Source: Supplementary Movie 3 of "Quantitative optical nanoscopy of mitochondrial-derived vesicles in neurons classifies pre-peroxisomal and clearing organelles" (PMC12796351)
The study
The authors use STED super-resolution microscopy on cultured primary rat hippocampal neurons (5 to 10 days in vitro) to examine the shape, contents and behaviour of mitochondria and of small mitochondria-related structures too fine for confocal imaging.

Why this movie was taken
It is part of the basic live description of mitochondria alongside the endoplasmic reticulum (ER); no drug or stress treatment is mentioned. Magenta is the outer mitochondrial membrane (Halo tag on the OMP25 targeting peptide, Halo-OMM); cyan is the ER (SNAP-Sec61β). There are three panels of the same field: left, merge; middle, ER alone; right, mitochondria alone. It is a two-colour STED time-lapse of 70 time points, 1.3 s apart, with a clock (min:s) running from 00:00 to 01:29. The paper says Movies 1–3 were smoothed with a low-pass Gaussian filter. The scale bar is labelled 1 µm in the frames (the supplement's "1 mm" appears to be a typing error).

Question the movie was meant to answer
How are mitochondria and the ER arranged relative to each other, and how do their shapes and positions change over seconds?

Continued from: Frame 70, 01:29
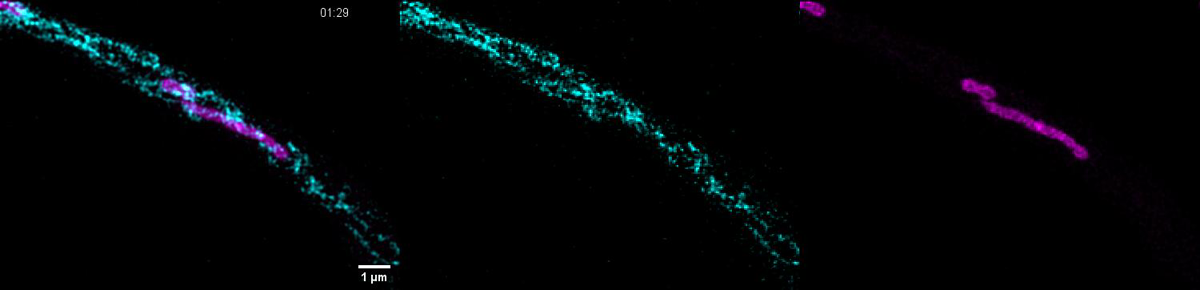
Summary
In this neurite, the ER forms a continuous but restless network of lengthwise tubules around two separate mitochondria. Its strands part, rejoin and close into loops within 1–5 s, probably through sliding junctions, zippering or movement along microtubules. One opening beyond the short arm of the long mitochondrion lasts much longer, clearly from 00:41, before elongating by 01:10.

The long mitochondrion is not stationary at first. From about 00:05 to 00:24 it creeps 0.6–0.75 µm away from its neighbour, at about 0.03 µm/s, and then snaps back within 1.3 s, its far end by about 0.55 µm, becoming shorter and thicker. A waist near its far tip deepens from the first seconds, is thinnest at 00:28–00:31, recovers by 00:40 and is gone by 00:52. After the recoil the kink is drawn into a thread about 0.2 µm wide and up to 0.9 µm long (00:36–00:37), which refills by 00:50. From then on the mitochondrion is docked. A bright outer membrane patch, present from the start, disappears at 00:15 just as a body about 0.3 µm across appears beside it. That body then stays in one place in the neurite, even as the mitochondrion slides past and recoils, and is not seen to leave. The second mitochondrion hardly moves.

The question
The movie answers this partly. It clearly shows ER strands flanking and overlapping the mitochondria, with recurrent overlap at the kink and far end (00:00, 00:13, 00:52, 01:29), and running along both sides of the thin thread (00:26–00:40). The ER remodels within seconds, faster than the mitochondria move, and the share of ER over the kink rises while that over the far third falls. Mitochondrial shape changes are reversible (00:13, 00:26, 00:31, 00:40, 00:52).

It does not establish membrane contact, tethering or which organelle drives the other. ER is denser at the far neck than nearby only at about 00:14–00:24, not when the neck is thinnest. Strands above or below would overlap in this single plane, and sparse ER signal can mimic gaps. ER brightness also falls steadily and steps up field-wide at 00:52 and 01:08, so only relative ER changes can be read. One field with one well-seen mitochondrion, followed for 89 s without a neurite marker or perturbation, cannot show how general the behaviour is. The authors describe the thread as a nanotunnel between two mitochondria likely undergoing fission; within these 89 s it thickens again and no division is seen.

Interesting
1. The mitochondrion creeps for about 20 s, recoils in about 1.3 s, and only then draws out a thread that refills over some 15 s. This suggests tension building against an anchor and being released. The motion and shapes are well supported; the force is a guess. In other cells, pulling draws thin tubules from mitochondria, and they either divide or retract (PMC10998583). Labelling microtubules and the anchor syntaphilin, then acutely inhibiting motors or depleting the anchor, would test it.

2. The small outer-membrane body persists for over a minute after 00:15 and holds its place while the mitochondrion moves. Each time it looks absorbed (00:27–00:37, and near 01:24–01:29), its site becomes brighter, as if it lay over the mitochondrion. A vesicle with its own tether is moderately likely; a bud on a sliding stalk remains possible, as does its formation from the bright patch at 00:14–00:15. Matrix, inner-membrane and vesicle-cargo markers, with volumetric imaging or correlative electron microscopy, would test this.

3. The far-tip neck narrows over about 30 s, then recovers by 00:40. This could be an aborted division or a passive tension effect; ER enrichment before, but not during, the thinnest phase leaves ER involvement uncertain. Imaging Drp1 and a matrix marker in 3D, with and without Drp1 inhibition, would help separate these.

